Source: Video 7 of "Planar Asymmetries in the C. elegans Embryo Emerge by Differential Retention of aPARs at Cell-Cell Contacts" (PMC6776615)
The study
The authors film living C. elegans embryos with tagged cortical and polarity proteins, in wild type and after RNAi or mutation, around the time left-right asymmetry is set up. They ask how the cell cortex and polarity proteins behave once cells touch each other.

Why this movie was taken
It compares three anterior/apical PAR proteins (aPARs) in wild-type embryos. Three different embryos are shown side by side in greyscale, each seen from its left side: mCherry::PAR-6 (left), GFP::PKC-3, a kinase (middle), and PAR-3::GFP (right). Brighter means more tagged protein. The stage is about the 6- to 8-cell transition. The paper focuses on the cell ABpl, which touches ABal in front and P2 behind; cells are not labelled in the frames. Spinning disk confocal, probably projections of apical sections about 10 s apart. The clock (h:min:s) runs from 0 to 8 min after ABp division is completed. Scale bars 5 µm.

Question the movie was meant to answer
Where is each of the three proteins in the cells over time, and do the three behave alike or differently?

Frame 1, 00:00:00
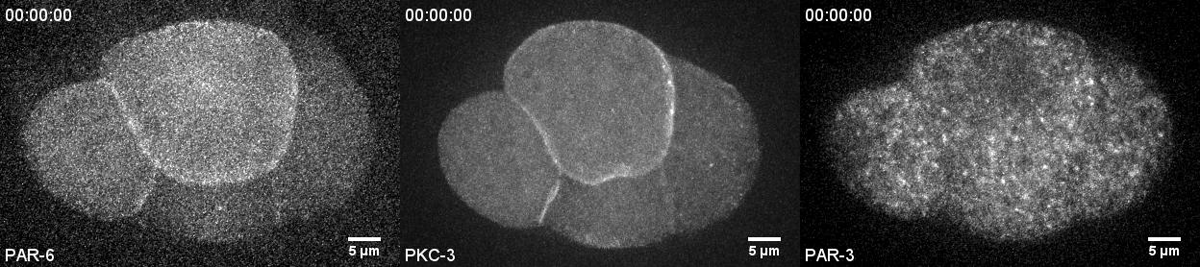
The six-cell C. elegans embryo has just finished dividing ABp, leaving ABpl as the large cell on its left flank, with ABal in front, P2 behind and EMS beneath. From other work, PAR-6, the kinase PKC-3 and the scaffold PAR-3 occupy contact-free, outward-facing cortex at this age, because the RhoGAP PAC-1, recruited to contacts, keeps CDC-42 inactive there. Active CDC-42 holds PAR-6 and PKC-3, whereas PAR-3 can form membrane clusters. Flowing actomyosin can also carry cortical proteins. The movie asks whether the three share one pattern as ABpl shifts among its neighbours.

At the start they do not. PKC-3 lines ABpl's margins, strongest toward P2 and along ABal, and also marks the ABal–EMS boundary; its signal over ABpl's free surface is diffuse. PAR-6 traces a similar but fainter, noisier outline. PAR-3 instead sits in scattered clusters on ABal, EMS and P2, without a clear boundary line. Over ABpl itself, the close-up shows fewer clusters dorsally and more toward the ventral and posterior sides.

The margin signal could be protein gathered at the edge of the apical surface, or partly two membranes seen edge-on; the image cannot say which neighbour contributes it. Separate embryos and tags make brightness comparisons between proteins unsafe.

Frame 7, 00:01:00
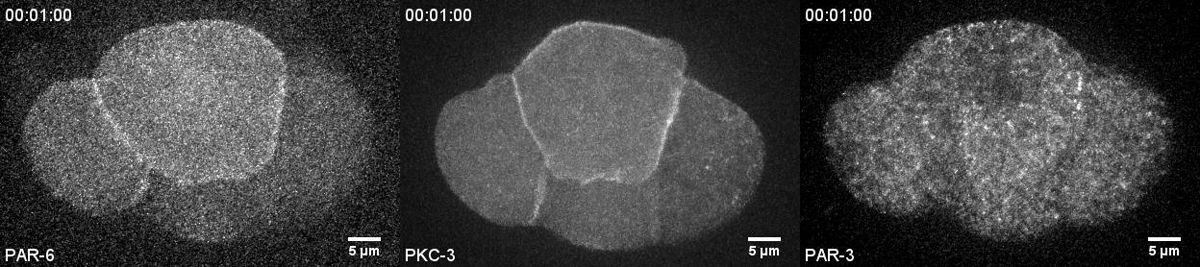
ABpl is settling after division, losing its rounded shape and pressing against its neighbours. In the PKC-3 embryo its outline turns polygonal as its edges with ABal and P2 straighten, probably because mitotic rounding relaxes while adhesion and cortical tension reshape the contacts. At 01:00 a smooth lobe with little labelled rim swells at its free dorsal-posterior corner, next to P2. This looks like a bleb of ABpl itself, which would fit a contracting cortex, though a cell behind is not excluded.

PKC-3 stays on ABpl's margins through this reshaping and remains strong toward P2. PAR-6 still traces a similar outline, so these two continue to agree, as expected if they act as one complex.

PAR-3 changes most. Clusters on ABal and P2 become sparser and dimmer, those on EMS less clearly so, while by about 40 s bright ones line up along ABpl's dorsal-posterior margin. ABpl's ventral half now stands out from its neighbours, but a dorsal patch stays poor in clusters. PAR-3 is therefore starting to mark part of the same edge, in spots. Cortical flow could gather clusters there, as could local assembly; bleaching or focus may contribute to the fading elsewhere.

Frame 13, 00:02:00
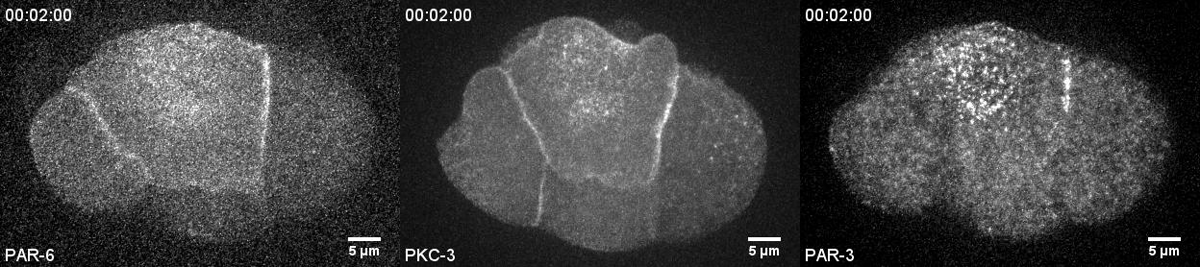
ABpl is building an apical patch of PAR-3 on its outward-facing cortex. Around 01:20 clusters thicken at its dorsal edge; by 01:40 they form a broken ring around the formerly cluster-poor patch, then fill it by 02:00. The clusters brighten while the dorsal ones shift inward, so local assembly and converging cortical flow probably both contribute. In zygotes, the mitotic kinase PLK-1 blocks PAR-3 oligomerization, so mitotic exit could be releasing it here.

PKC-3 puncta also appear on ABpl's dorsal and central surface from about 01:30, and PAR-6 gains a fainter central haze. The three proteins are thus converging on an apical domain, perhaps with PAR-6 and PKC-3 loading onto PAR-3 clusters, though separate embryos cannot show co-assembly.

Their edges still differ. PAR-3 consolidates into a short line on the dorsal half of the P2 side only, whereas PAR-6 and PKC-3 run along that whole, now straighter edge and also along ABal.

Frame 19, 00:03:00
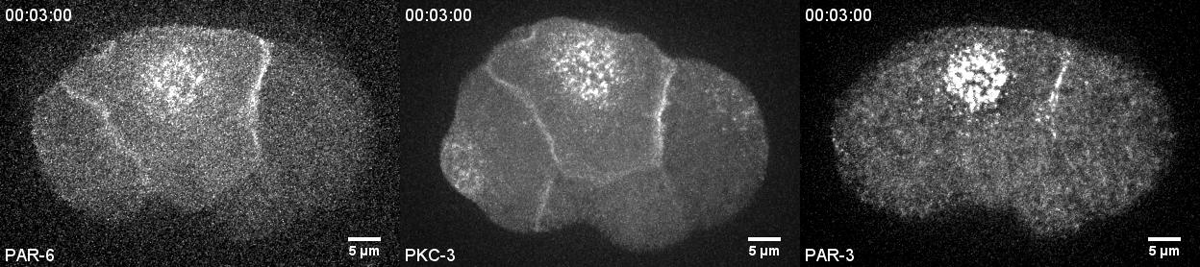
ABpl is compacting its loose apical clusters into a dense cap. In the PAR-3 embryo a broad field of separate puncta draws inward and crowds into a disc about 11 µm across, leaving cluster-poor cortex around it. Neighbouring clusters approach one another by about 5% every 10 s, which supports convergent flow, probably actomyosin contraction, over assembly in place alone. The puncta also merge and brighten, so oligomerization or fresh recruitment may add to it.

PKC-3 concentrates in a similar cap, and PAR-6 follows more faintly, becoming granular by about 02:50. The three now agree over ABpl's free surface, which fits PAR-3 clusters being carried together with PAR-6 and PKC-3.

Edges remain different: PAR-3 still favours the dorsal half of the P2 side, though small clusters now extend it ventrally, while PAR-6 and PKC-3 keep both the P2 and ABal margins. From about 02:40 PKC-3 also forms a small punctate patch at ABal's anterior tip, suggesting ABal can build its own cap.

Below ABpl, EMS is dividing: its posterior half rounds up from about 02:20, and by 03:00 in the PKC-3 embryo a notch separates it from a smaller anterior part, probably E and MS forming.

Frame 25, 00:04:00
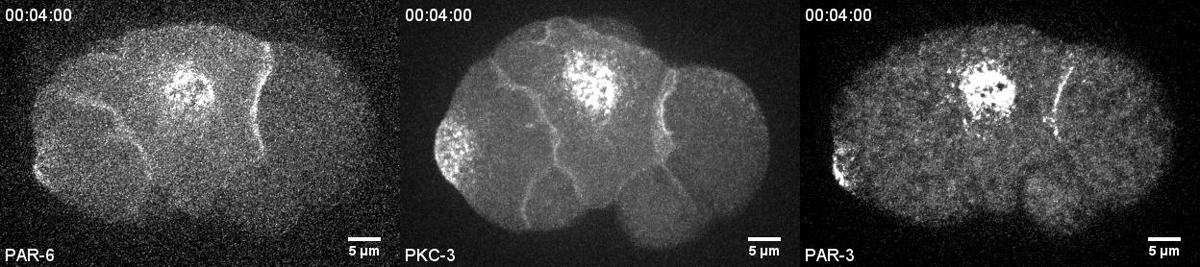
ABal is now building its own apical cap, which confirms the earlier suggestion from PKC-3. PKC-3 thickens into a dense patch at ABal's free anterior tip; PAR-3 clusters appear there from about 03:20 and brighten sharply by 03:40, with PAR-6 fainter. All three proteins therefore gather on contact-free cortex in a second cell, probably by the same clustering and flow. Order between proteins cannot be judged across separate embryos.

ABpl's cap tightens further. Its PAR-3 disc shrinks by about 1.5 µm, gaps between clusters partly close, and it shifts about 2 µm ventrally and posteriorly while the P2 edge stays put. That fits cortical flow carrying the cap across the cell. PAR-6 and PKC-3 caps move ventrally too, less far.

The edges still disagree: PAR-3 remains on the upper P2 side and absent from the ABal side, where PAR-6 and PKC-3 persist.

The EMS furrow finishes separating the probable MS and E, and in the PKC-3 embryo ABpl pushes a wedge ventrally between them. From other work, ABpl sends a lamellipodium into this cleavage groove and adheres preferentially to MS through E-cadherin, before it moves across the embryo [PMC8484649].

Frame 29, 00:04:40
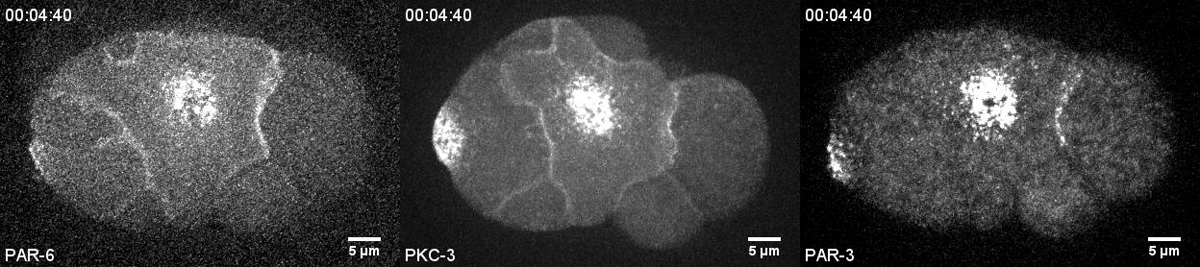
ABpl's cap now moves ventrally while its own compaction slows. In the PKC-3 embryo the cap descends nearly 4 µm, in the PAR-6 and PAR-3 embryos only 1-2 µm. In the PKC-3 embryo the boundary with a dorsal-anterior cell, probably ABar, visible as a short line since about 02:30, lengthens, and a second line emerges along ABpl's dorsal edge from about 04:20, probably against ABpr. More of the dorsal cells thus comes into view as ABpl's surface moves ventrally. Chiral cell movements at this stage could cause this, and so could rolling of the embryo. P2's outline sinks only about 1 µm while the PKC-3 and PAR-3 caps at ABal's tip shift 1-2 µm dorsally, so the cells do not all move alike; cortical flow, cell movement and some tilt probably combine.

PKC-3's cap still becomes slightly narrower and denser. PAR-3's disc stays near 10 µm, but its stray anterior and ventral clusters vanish, probably swept in or dissolved. ABal's caps persist, with PKC-3's becoming narrower.

PAR-3 at P2 reaches slightly further ventrally as a thinner, beaded line, while PKC-3 there fades somewhat. PAR-3 remains absent from the ABal edge, so the difference at the margins holds.

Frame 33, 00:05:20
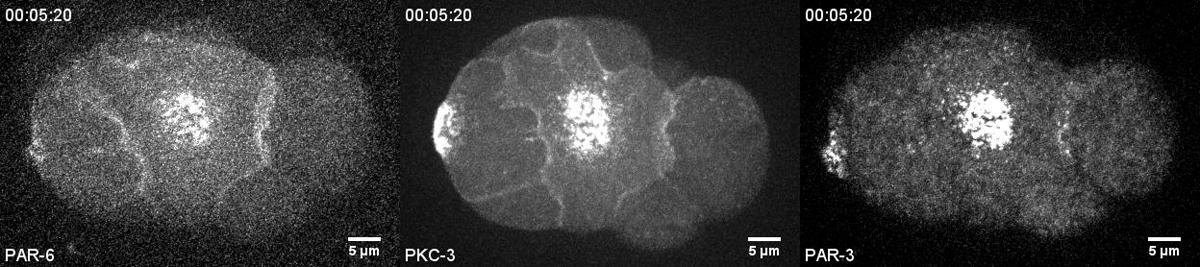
ABpl's compacted cap now travels ventrally almost as a unit. In the PAR-3 embryo its dorsal and ventral edges both advance about 3 µm, so it stays close to 10 µm long, and PAR-6's cap does the same. PKC-3's ventral edge advances more than its dorsal edge, so that cap lengthens slightly. Matched movement of both edges fits the cell surface, or the whole cell, being displaced. P2's outline sinks by 1 µm or less, so the cap also moves relative to that neighbour. PAR-3 clusters still converge, a little more slowly than before, and central gaps partly close, so inward flow probably continues without shrinking the cap further. ABal's tip caps shift a further 1.5 µm dorsally, so part of the motion may be a tilt of the embryo.

At P2, PAR-3's beaded line fades from its dorsal end, leaving a short, dim ventral remnant; the earlier dorsal bias no longer holds. PAR-6 and PKC-3 persist there but spread into a broad band, probably because the contact tilts and is seen obliquely. A deepening dorsal notch in the PAR-3 embryo supports a changing ABpl–P2 contact.

PKC-3 along ABal becomes more jagged, its short spurs lengthening into ABal's territory, possibly membrane folds or ABpl protrusions. PAR-3 stays absent there. ABal's PKC-3 cap narrows against the embryo's edge, perhaps partly turning out of view.

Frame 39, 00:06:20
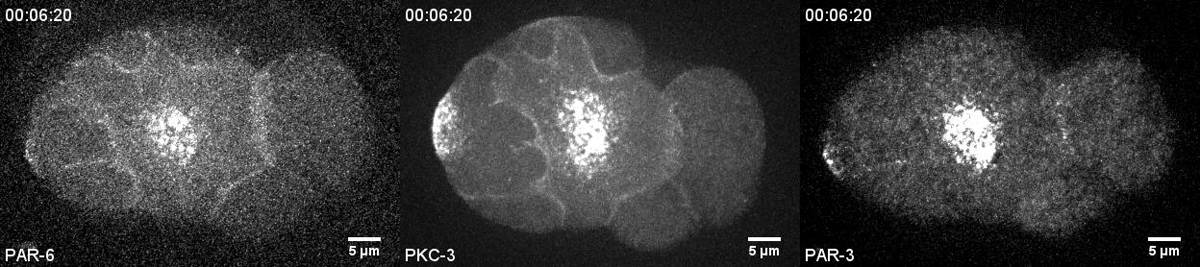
ABpl carries its compacted cap anteriorly and ventrally while its neighbours rearrange. The PAR-3 cap moves gradually, by about 2.5 µm toward ABal and as much ventrally, while the P2 edge stays almost in place. PAR-6's cap takes a similar path, and PKC-3's mainly extends ventrally. P2's outline rises 1-1.5 µm in all three embryos as the caps descend, so simple whole-embryo rolling cannot explain everything. Cell shape change, cortical flow or both probably contribute.

PAR-3's cap begins to lengthen, from about 10 to 12 µm, because its ventral edge advances about 3 µm and its dorsal edge half as much. Inward movement of its clusters weakens toward 06:20, so convergence no longer dominates.

PAR-6 and PKC-3 weaken along P2 by roughly half, but PAR-6 now shows more clearly on ABpl's ventral-posterior boundary. PAR-3 at P2 is reduced to dim, scattered spots. The ABal border grows more scalloped, with spurs marked by PKC-3 and PAR-6; a faint PAR-3 streak nearby is inconclusive. ABal's PKC-3 cap keeps nearly all its signal while its PAR-3 cap loses more than half, so viewing angle, rather than a real difference between proteins, may explain the mismatch.

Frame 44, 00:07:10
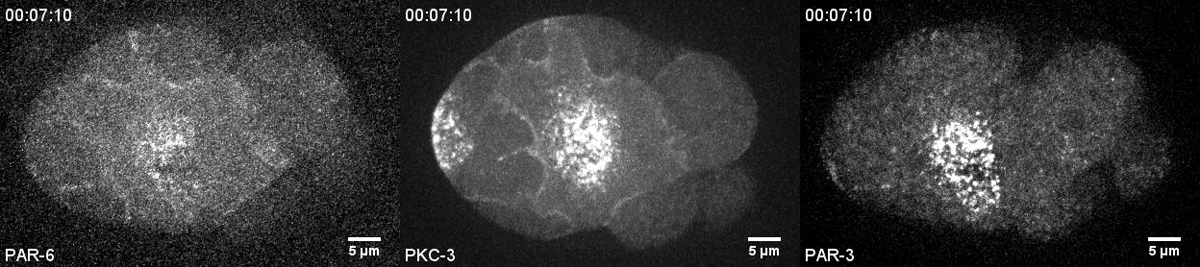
ABpl's apical cap now loosens and stretches, reversing its earlier compaction. In the PAR-3 embryo the ventral edge advances about 6 µm but the dorsal edge only about 2 µm, so the cap lengthens from roughly 12 to 16 µm, mostly after 06:30. Its clusters separate, with gaps opening posteriorly and ventrally from about 06:40, and the convergence between them has ended. Simple sliding would not stretch the cap; probably the cortex is extending ventrally with the cell, or contractile tension is relaxing. In a companion wild-type embryo (Video 1), the myosin ring around the cap also fades over this period, which favours relaxation. The cap's total PAR-3 signal hardly changes, so wholesale dissolution is unlikely. PKC-3's cap widens into separate puncta and PAR-6's becomes fainter and more scattered, so all three still behave alike here.

Behind ABpl, P2 probably divides into C and P3: a furrow and a smaller posterior-ventral lobe emerge in the PAR-3 and PKC-3 embryos. PAR-6 and PKC-3 fade further along that margin, while PAR-3 briefly re-forms a short line there before weakening.

ABal's PKC-3 cap spreads, but its PAR-3 cap nearly disappears between 06:30 and 06:50; tilt still could explain the difference.

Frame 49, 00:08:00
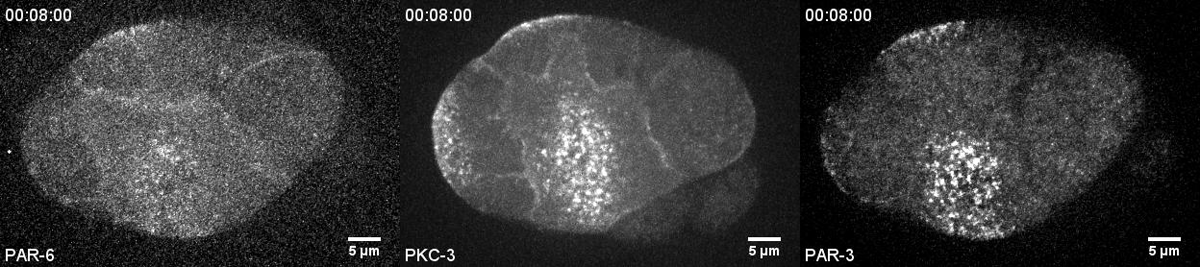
ABpl's apical cap keeps moving ventrally as the embryo turns or its cells shift. In the PAR-3 embryo both cap edges now move about 3 µm ventrally, so length stays near 16 µm while clusters separate and reach the ventral outline. Unlike the earlier one-sided stretch, this resembles bulk movement. The PAR-3 cap also loses about 40% of its signal and PAR-6's fades and disperses, partly perhaps because they curve out of view. PKC-3's cap lengthens to about 20 µm and narrows slightly, its total signal nearly unchanged.

Along the dorsal-anterior surface all three proteins now mark free cortex, PKC-3 from about 07:20 and PAR-3 clearly from 07:40. This is probably an ABar or ABpr cap coming into profile: a companion right-side view (Video 8) shows both of those dorsal cells carrying PAR-3 caps since about 02:00. Turning or chiral movement is therefore likelier than new assembly.

Behind ABpl, PKC-3 re-forms a sharp line against the probable C cell, so its earlier fading was not permanent and may have reflected P2's division or tilt. PAR-6 marks C's dorsal boundary, but PAR-3 shows no matching line. The proteins thus end alike in occupying apical caps but different at contacts. ABal's PKC-3 cap dims and disperses.

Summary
ABpl, newly born, turns its contact-free cortex into an apical domain. In other work, PAC-1 is thought to keep CDC-42 inactive at contacts, restricting PAR-6 and PKC-3 to free cortex [PMC13015541]; PAR-3 can cluster, and actomyosin flow can carry the clusters. At 0:00, PAR-6 and PKC-3 line ABpl's margins, while scattered PAR-3 clusters spare dorsal ABpl. As ABpl flattens against ABal and P2, clusters on those neighbours fade. PAR-3 then appears on part of the P2 side (from about 0:40) and on ABpl's dorsal surface (about 1:20-2:00). From 1:40 to about 4:00, puncta draw inward and brighten into a dense cap about 10 µm across, probably through convergent flow plus local assembly. PKC-3 forms a similar cap and PAR-6 a fainter one. ABal builds a cap at its free anterior tip from about 2:40. EMS divides at about 3:00 and ABpl wedges ventrally between its daughters. From about 4:00 the compacted cap moves ventrally, then also anteriorly. From about 6:40 it loosens and stretches as P2 divides and neighbours rearrange, through cell movement, shape change, rolling or a mixture. By 8:00 another cap is visible on dorsal-anterior free cortex.

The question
The movie answers this partly: clearly for the caps, less so for the contacts. On ABpl's free surface the three proteins behave alike: they gather into an apical cap, which later spreads (2:00, 4:40, 6:20, 8:00). At contacts they differ. PAR-6 and PKC-3 mark both the ABal and P2 sides (2:00, 4:40), and their P2 signal fades by more than half as the cap persists, PKC-3 from about 2:30 and PAR-6 from about 4:40. PAR-3 marks only part of the P2 side, transiently, and shows no clear ABal line. At 8:00 PKC-3 lines the boundary with the probable C cell, with no matching PAR-3 line. Fading at contacts while the cap is maintained is compatible with transfer from contacts to free cortex, but tilt of the contact could also lower it. Separate embryos, different tags and noisy PAR-6 prevent tests of colocalization, order or relative amount. A second wild-type PAR-3 embryo (Video 9) repeats the cap and the P2-side line; which membrane carries the edge signal remains unknown.

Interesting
First, PAR-3 marks ABpl's P2 side but not its ABal side, although PAR-6 and PKC-3 mark both. P2 may provide a local cue, or cortical flow may leave clusters there. In one gsk-3 RNAi embryo (Video 9), PAR-3 instead lines the ABal and EMS sides, lacks the P2 line and makes no dense cap, so a GSK-3-dependent pathway, perhaps Wnt signalling from P2, is a candidate. I am fairly confident of the pattern, not the cause. Mosaic labelling would identify the membrane; removing P2 or recombining cells would test the cue.

Second, the cap compacts, travels about 5 µm ventrally with little change in size between 4:00 and 5:20, then stretches while its clusters stay bright until about 7:10. Contractility may build it and cell extension or relaxing tension may pull it apart. In a companion embryo (Video 1), myosin rings the PAR-6 cap during compaction and fades as it loosens. I am moderately confident, since tilt could distort its length. Laser cuts or acute myosin inhibition, imaged in 3D with PAR-3, would test this.

Third, at 0:00 PAR-3 clusters cover the neighbours while dorsal ABpl is nearly bare; by 2:00 this has reversed. Cell-cycle control of oligomerization is possible, since PLK-1 blocks it in zygotes [PMC7859328], but bleaching or focus may contribute to the fading. My confidence is low; testing needs a cell-cycle marker, timed PLK-1 inhibition and bleaching controls.

